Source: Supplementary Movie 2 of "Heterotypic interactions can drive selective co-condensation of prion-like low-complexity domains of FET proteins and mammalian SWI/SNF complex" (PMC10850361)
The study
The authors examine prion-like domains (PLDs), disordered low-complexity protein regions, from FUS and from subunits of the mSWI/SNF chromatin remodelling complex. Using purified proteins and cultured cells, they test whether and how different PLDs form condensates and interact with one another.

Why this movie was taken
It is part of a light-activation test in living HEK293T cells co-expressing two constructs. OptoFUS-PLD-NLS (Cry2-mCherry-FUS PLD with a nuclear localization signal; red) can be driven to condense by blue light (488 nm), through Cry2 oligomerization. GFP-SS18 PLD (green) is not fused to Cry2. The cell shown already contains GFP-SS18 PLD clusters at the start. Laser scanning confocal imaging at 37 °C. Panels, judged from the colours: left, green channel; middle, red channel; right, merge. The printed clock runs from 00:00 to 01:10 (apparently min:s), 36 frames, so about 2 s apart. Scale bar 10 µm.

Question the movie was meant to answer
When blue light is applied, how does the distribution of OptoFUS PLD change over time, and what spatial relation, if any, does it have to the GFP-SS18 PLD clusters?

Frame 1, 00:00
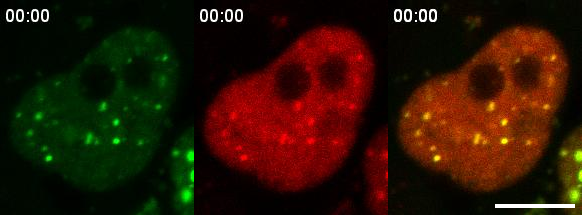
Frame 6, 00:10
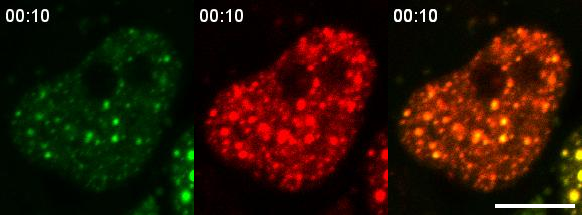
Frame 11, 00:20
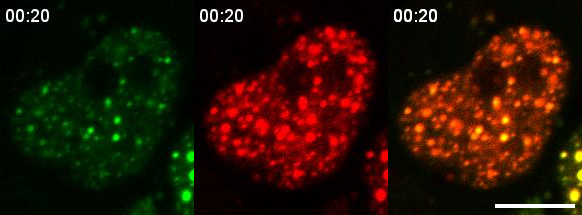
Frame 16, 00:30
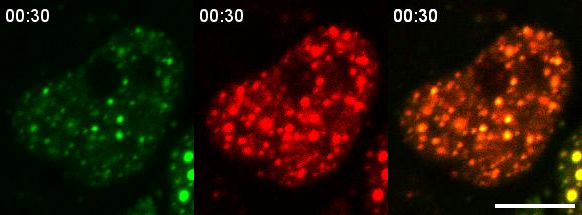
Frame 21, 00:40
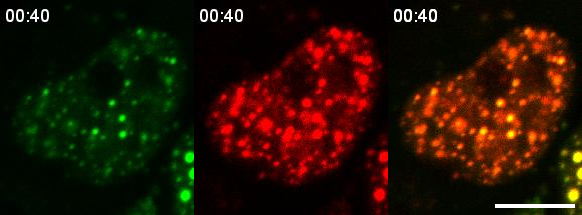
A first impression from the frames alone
Recruitment runs backwards too: GFP-SS18 PLD without Cry2 becomes punctate after OptoFUS-PLD condenses. Seen: at 00:00 the GFP pool between clusters is smooth. From 00:02 it becomes granular, with faint puncta at many new OptoFUS foci. The notes measured typical enrichment rising from about 1.7 to 2.0 times the dilute pool between 00:10 and 00:20, then holding. Known: PLDs associate through many weak contacts. Inference: FUS PLD condensates act as scaffolds that draw in SS18 PLD. The GFP enrichment appears to lag the OptoFUS burst, as partitioning into a growing scaffold would, rather than co-nucleation. Red-to-green crosstalk would instead track OptoFUS brightness instantly and with a fixed ratio.

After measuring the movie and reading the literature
New FUS droplets quickly pull in SS18
When blue light makes FUS fragments clump in the nucleus, SS18 fragments that do not respond to light collect in the new clumps within about 2 to 4 seconds, as the authors already reported, and the suggested delay of 10 to 20 seconds is not supported.

Two limits come first. No file shows GFP alone or OptoFUS alone, so cause is tested only indirectly; and each movie is one cell.

GFP-SS18 PLD has no Cry2, so light should not cluster it directly. In this nucleus it changes from a smooth pool at 00:00 to puncta on OptoFUS-PLD foci. I tracked the foci back and kept 45 that had no individually significant GFP at 00:00 and never clipped in red. GFP contrast rose in 38 of 45, and GFP exceeded that at displaced points in 44 of 45 by 2 s: excess 2.6 grey levels at 0 s, 7.0 at 2 s, 10.9 at 20-32 s. Movie 1 repeats this in 30 of 33 foci and Movie 3, weakly, in 31 of 42. Against a clean story, seven foci did not rise, only 12 of 45 rose by more than 3 sd, and a small GFP excess was present before light in 34 of 45. Faint seeds may therefore contribute.

Crosstalk is tested by old GFP clusters. Their OptoFUS contrast more than doubled in one frame while GFP stayed level: apparent bleed -0.001 (CI -0.057 to 0.045), at most 0.097 after allowing for bleaching, against 0.19-0.21 at new foci. Dilute GFP also falls faster than total GFP. The paper's stills show three GFP partners flat at OptoFUS foci.

The first reader's lag of 10-20 s fails. Injected lags of 4 s or more would have been seen here. The 2 s frame does show GFP slightly behind, 0.82 (0.71-0.94) of its late ratio, recovering to 1.01 at 4 s; this fits a lag of up to about 2 s or a tracking bias. Movie 1 is similar or smaller at 2 s (0.95, 0.82-1.11). Movie 3 suggests more delay, 0.73 (0.57-0.88) at 4 s, but with weak signal.

The best reading is rapid co-condensation. That PLD contacts drive it is inferred, and monomer recruitment cannot be told from condensation of pre-formed complexes.

The paper already says SS18 PLD "was enriched simultaneously" at light-induced OptoFUS sites. For this cell it describes only seeding, although Fig. 7e shows the added granules. Exchange in SS18 condensates takes about 2 s, so fast entry is expected. The finding is real but ordinary; what remains is that both directions occur in one nucleus.

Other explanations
1. Red-to-green crosstalk as main cause, about 5%. For: ratio near 0.2 in this movie and Movie 1, nearly constant in time. Against: at old GFP clusters (n=23 unclipped) OptoFUS contrast went 36 to 79 in one frame and GFP 25.5 to 25.4; apparent bleed -0.001 (-0.057 to 0.045), or 0.058 (0.011-0.097) if 10% bleaching is allowed; Movie 3 -0.047 to 0.069. New foci have 0.19-0.21. A minor share, up to about half at the extreme confidence limit, is not excluded.
2. Faint SS18 seeds already at these sites, about 35% as a contributor. For: small pre-light excess, 2.6 (1.4-3.8), in 34/45 foci, also 1.5 (0.8-2.4) in Movie 3 and 1.0 (0.1-1.9) in Movie 1; seeding is the authors' claim. Against as whole account: the excess grows about 4-fold here and over 10-fold in Movie 1.
3. Lagging client partitioning. Lag of 4 s or more: about 5% in this cell; injected lags would have shown. Lag of about 2 s or less: open, about 40%. For: 2 s ratio 0.82 (0.71-0.94). Against: already 1.01 at 4 s; Movie 1 2 s ratio 0.95 (0.82-1.11); tracking on red peaks favours red in the dimmest frame (inference). Movie 3 favours a lag (4 s ratio 0.73, 0.57-0.88) but its GFP rise is weak and the injected-lag test separates taus poorly there.
4. Focus shift or drift, under 5%: displaced points stay at 3.3-4.6 grey levels throughout.
5. Old clusters moving into new foci: may affect individual foci after 20 s, not the 2-4 s rise.

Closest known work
PMC10850361 (opened): same constructs, same effect, called simultaneous, in a cell without SS18 condensates. What is left: the effect also occurs in a cell that has clusters, visible but undescribed in Fig. 7e, and a bound of about 2 s on any lag in this cell.
PMC8253816 (opened): SS18 condensates are Tyr-dependent, exchange with tau about 1.8-1.9 s, and FUS IDR can replace the SS18 IDR; no OptoFUS co-recruitment in the passages read.
PMC10187436 (abstract opening only): FUS and A1 low-complexity domains phase separate more readily together; different partner.
PMC9251840 (abstract opening only): FET fusion proteins bind SWI/SNF complexes; biochemical.

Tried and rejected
Whole-nucleus green-on-red slope as lag test: mixes clipping, drifting clusters and foci with earlier GFP. First tracking with a low GFP threshold: only 5 unclipped new foci, replaced by a random-position noise limit. Per-pixel green floor at high red: not decisive. Random nuclear positions alone as sham: replaced by displaced points paired to each focus. My first claim of no resolvable lag was too strong: the 2 s frame alone gives 0.82 (0.71-0.94), so it is now a bound of about 2 s. Damaged last frames of Movies 1 and 3 were left out of tracking.

